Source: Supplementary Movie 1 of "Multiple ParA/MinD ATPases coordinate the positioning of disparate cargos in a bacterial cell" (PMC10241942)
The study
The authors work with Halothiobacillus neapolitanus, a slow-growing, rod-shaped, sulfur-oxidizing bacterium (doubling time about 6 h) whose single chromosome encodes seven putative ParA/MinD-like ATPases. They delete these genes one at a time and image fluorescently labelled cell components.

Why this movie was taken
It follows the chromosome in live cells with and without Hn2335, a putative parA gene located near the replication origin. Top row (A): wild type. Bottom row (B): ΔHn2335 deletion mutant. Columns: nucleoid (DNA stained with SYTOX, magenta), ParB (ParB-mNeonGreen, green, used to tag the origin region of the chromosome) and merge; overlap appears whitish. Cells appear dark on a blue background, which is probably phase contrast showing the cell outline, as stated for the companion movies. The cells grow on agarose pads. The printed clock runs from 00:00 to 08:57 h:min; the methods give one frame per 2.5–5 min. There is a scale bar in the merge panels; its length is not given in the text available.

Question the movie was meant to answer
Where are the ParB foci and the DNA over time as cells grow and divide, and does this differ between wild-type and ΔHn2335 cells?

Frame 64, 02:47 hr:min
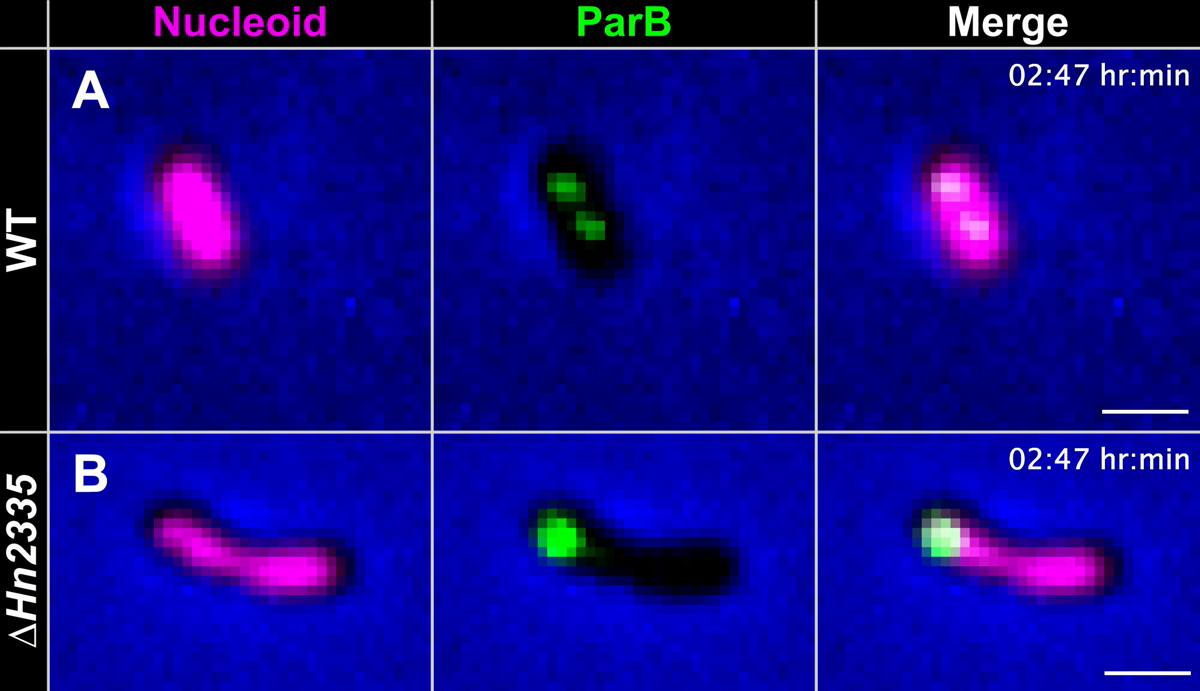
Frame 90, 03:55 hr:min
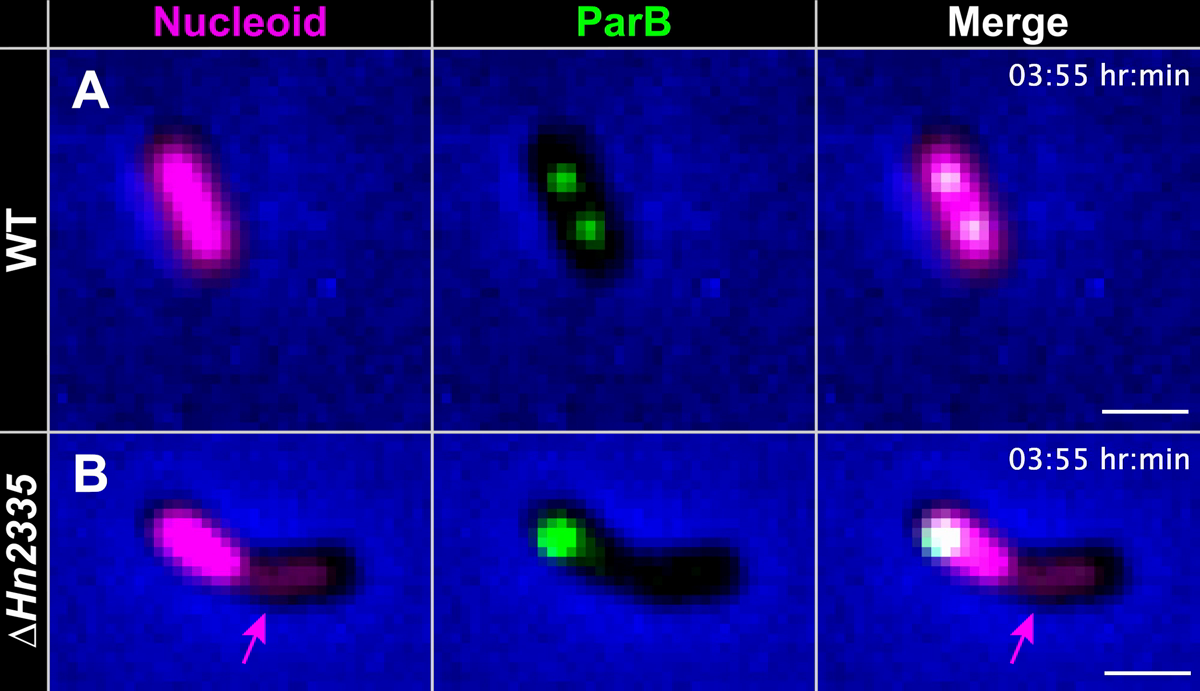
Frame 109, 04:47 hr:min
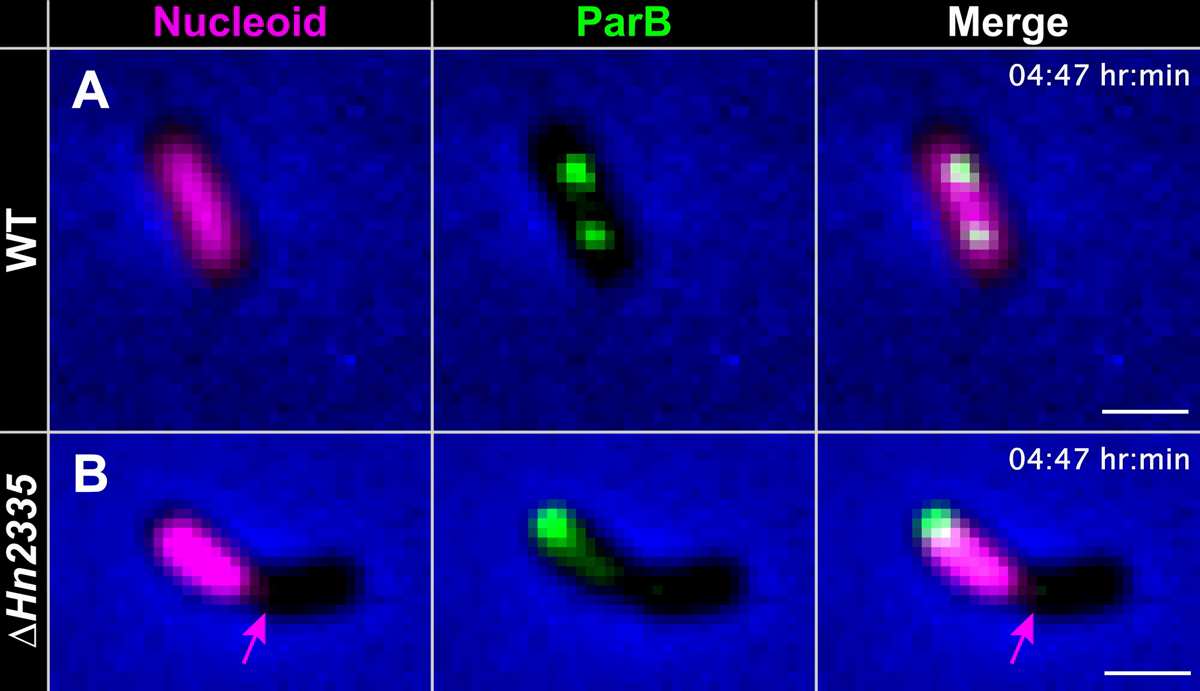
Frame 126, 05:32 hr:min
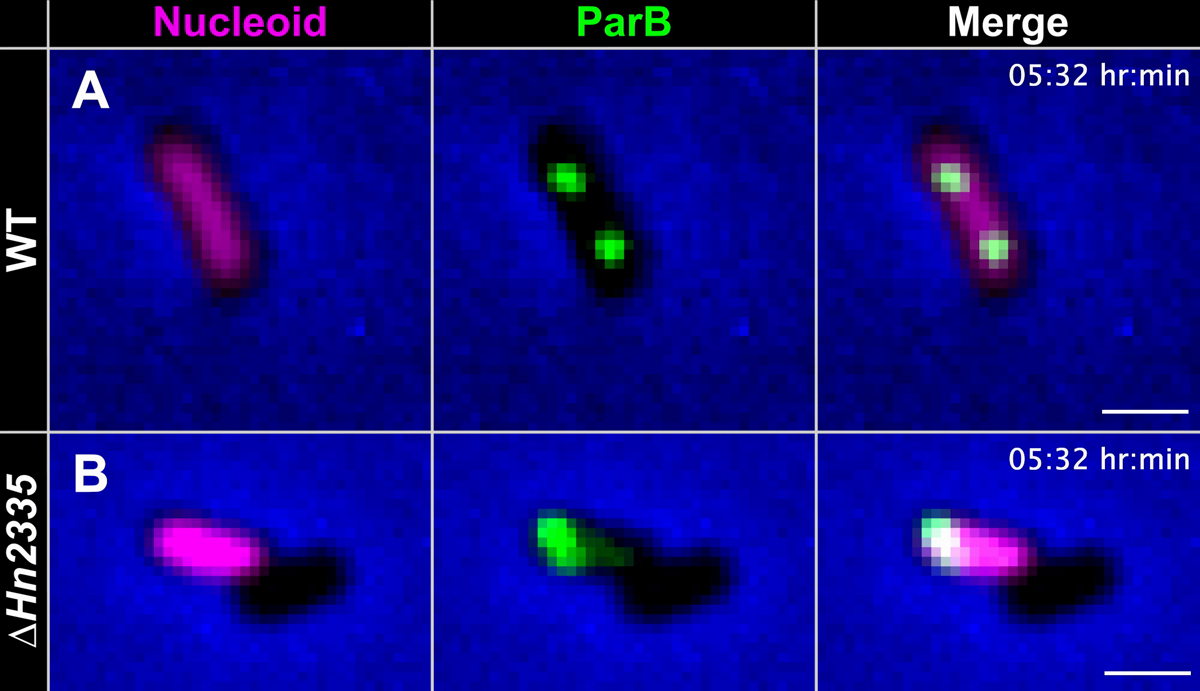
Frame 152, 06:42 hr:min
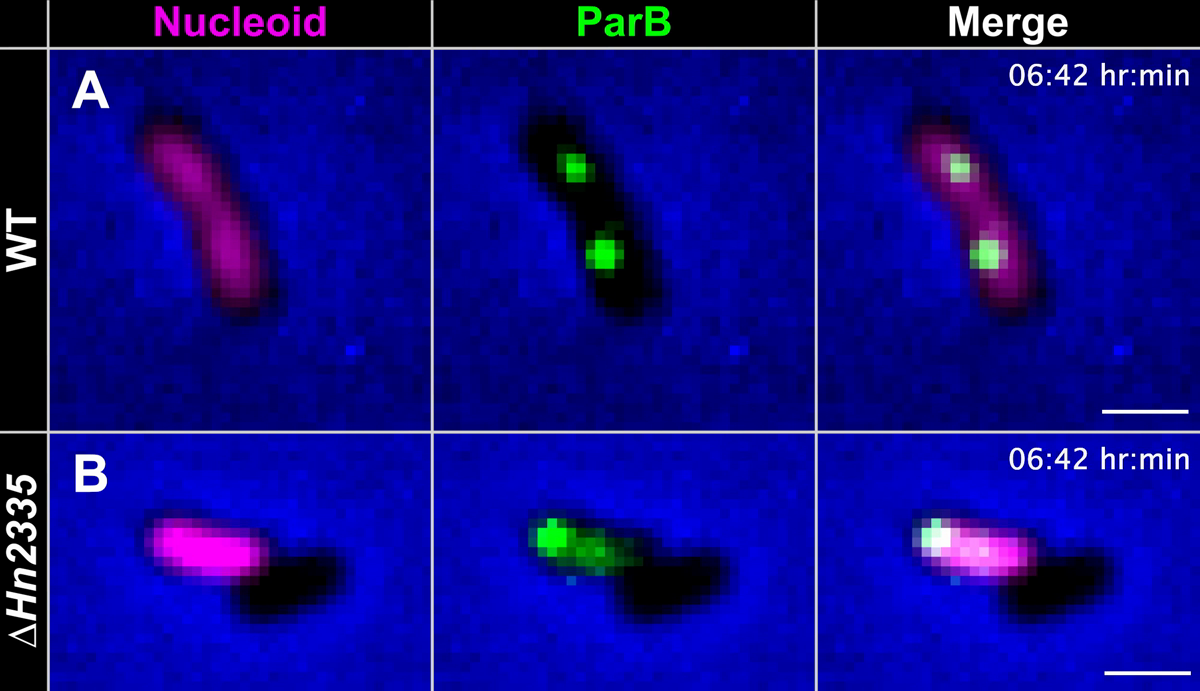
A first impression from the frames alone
ParB loosens from one dense cluster into a haze and lobes after the DNA arrives. Frames: ParB is one compact saturated cluster for over three hours. It shows a faint tail from about 03:47-04:05, a clear haze reaching toward the waist by 04:47, then an elongated or two-part body by 05:05, while the polar cluster becomes smaller. The wild-type cell showed no such haze when its nucleoid was equally saturated. Inference: the timing links the redistribution to DNA transfer. Possible causes are ParB loading on nonspecific DNA in a crowded nucleoid, stripping of ParB clamps by translocation or replication, new origins, or ParB released from the cluster. Bleed-through from the intense SYTOX signal remains a rival, but the lobes are not shaped like the nucleoid.

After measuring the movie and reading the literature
Polar ParB cluster grows tail, later splits
In the one filmed cell lacking ParA, a bright clump of the origin-marking protein ParB at one end grows a faint tail as the DNA finishes moving into that half, and about one to three hours later becomes two clumps; why this happens was not tested.

What cannot be tested comes first. This is one cell and one DNA-transfer event (1 of 1); no other movie shows ParB in ΔparA, and there is no single-label control, independent origin tag or unclipped intensity. Any causal reading is therefore inference.

The observation itself holds. ParB is one round polar cluster for about 3.5 h, then gains a faint tail toward the constriction. DNA in the emptying half falls below 50% at frame 85 and below 20% at frame 93; haze area steps up at frame 94 and long-axis spread at frame 96, about 04:12. The short axis stays constant. A step fits better than a steady trend. Green above 20 covers 209 of 643 DNA pixels away from bright ParB in frames 81-110, against 37 of 458 before and 37 of 972 in wild type at the same frames.

The lobes are a later event. Two peaks are rare until about frame 146, present in 75% of frames 161-180 and in all from 181.

Several measurements narrow the story. The cluster was already broadening before transfer. The ParB share in the septum-side half did not rise with the tail and grew only later. An apparent poleward push, which I first reported, is at most 1-2 pixels against the cell outline and within the earlier range, so I withdraw it. Wild type has a little haze too.

SYTOX bleed-through is a fair worry, given SytoxBlue, a GFP filter set and a clipped black level. Bright DNA without ParB gave almost no green before transfer, and saturated DNA later fades while haze remains. The lobes cannot be bleed-through; for the tail it is disfavoured, not excluded. In Supplementary Movie 4, one of three followed ΔflhG cells, with no listed DNA stain, also loses its focus to a patch, so loosening is not specific to this event.

The likeliest reading is that several sister origins at the pole of a polyploid cell separate late without ParA, with weak ParB along the packed nucleoid beforehand. That the lobes are origins is inferred.

The source paper already plots the ending: Supplementary Fig. 2g, apparently this cell, is drawn with a large plus a small focus, then two, though the text stresses foci that did not split. Fig. 3a gives only still positions. The nearest outside result opened is septal DNA transfer displacing labels in E. coli. What remains new is a transient tail and its timing in one cell: a modest lead, best tested with many ΔparA cells carrying an independent origin tag and no SYTOX.

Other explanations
SYTOX Blue bleed-through: about 10-15% as main source of the faint tail, below 3% for lobes. For: SYTOX Blue with a GFP set at 470/40-525/50; clipped black level could hide it until DNA density doubles; dim green pixels over the brightest DNA before transfer (mean 1.55, max 19-26); tail reaches as far as the nucleoid; late septum-half green and red correlate, rho 0.40. Against: wild-type saturated DNA away from foci gives about 0, on few pixels and separate contrast; saturated-red area falls 2360 to 577 (fr93 to 201) while haze area does not.

Rotation, tilt or defocus as the left half bends: about 10%. Minor SD is flat, but no focal series exists.

New replication making extra origins: about 10%; compatible with the favoured view, copy number unreadable.

ParB stripped by septal translocation: about 5-8%. Known for other labels in E. coli; here the main ParB cluster never crosses the septum.

General late loosening of ParB (age, light, dye stress): about 10%. For: slow prior broadening and the ΔflhG cell. Against: step rather than line.

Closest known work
Nearest: PMC10241942, the source (opened): apparently the same cell, two-focus ending plotted. Left as new: only the transient tail and its timing against DNA transfer, in one cell.
PMC5345879 (passages opened): E. coli FtsK moves up to 80% of the chromosome through a nearly closed septum and strips HupA-mCherry and, less, SYTOX. Same: late one-way transfer with label displacement. Differs: no ParB, and no origin cluster in the receiving half reported in the passages read.
PMC3899335 (passages opened): M. xanthus ParB foci; no such event in the passages read.
Abstracts only, not opened: PMC8299390 (ParB at low density on distal DNA in vitro); PMC2895232 (P. aeruginosa parB mutants, multiple weaker scattered foci).

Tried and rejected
My earlier claim that the cluster is pushed poleward is withdrawn. It was read against the nucleoid, whose own outline changes. Against the cell outline the bright cluster lies 3.4 px from the pole (fr81-86), 2.4 (fr93-98), 1.2 (fr99-104), 2.1 (fr105-110) and 2.7 (fr111-116): a transient change of 1-2 px, with a pole estimate that itself jumps by about 1 px, and no closer than in fr1-40 (1.4-1.8).
Large immediate ParB move to the septum-side half: rejected.
"Wild type shows no haze": corrected to little haze.
Bleed-through: rejected for lobes, disfavoured but not excluded for the tail.
Loss of ParB from the cell: not supported, but totals are clipped. Repeated frames: none.
Eight literature searches found no report of this event; weak evidence of absence.

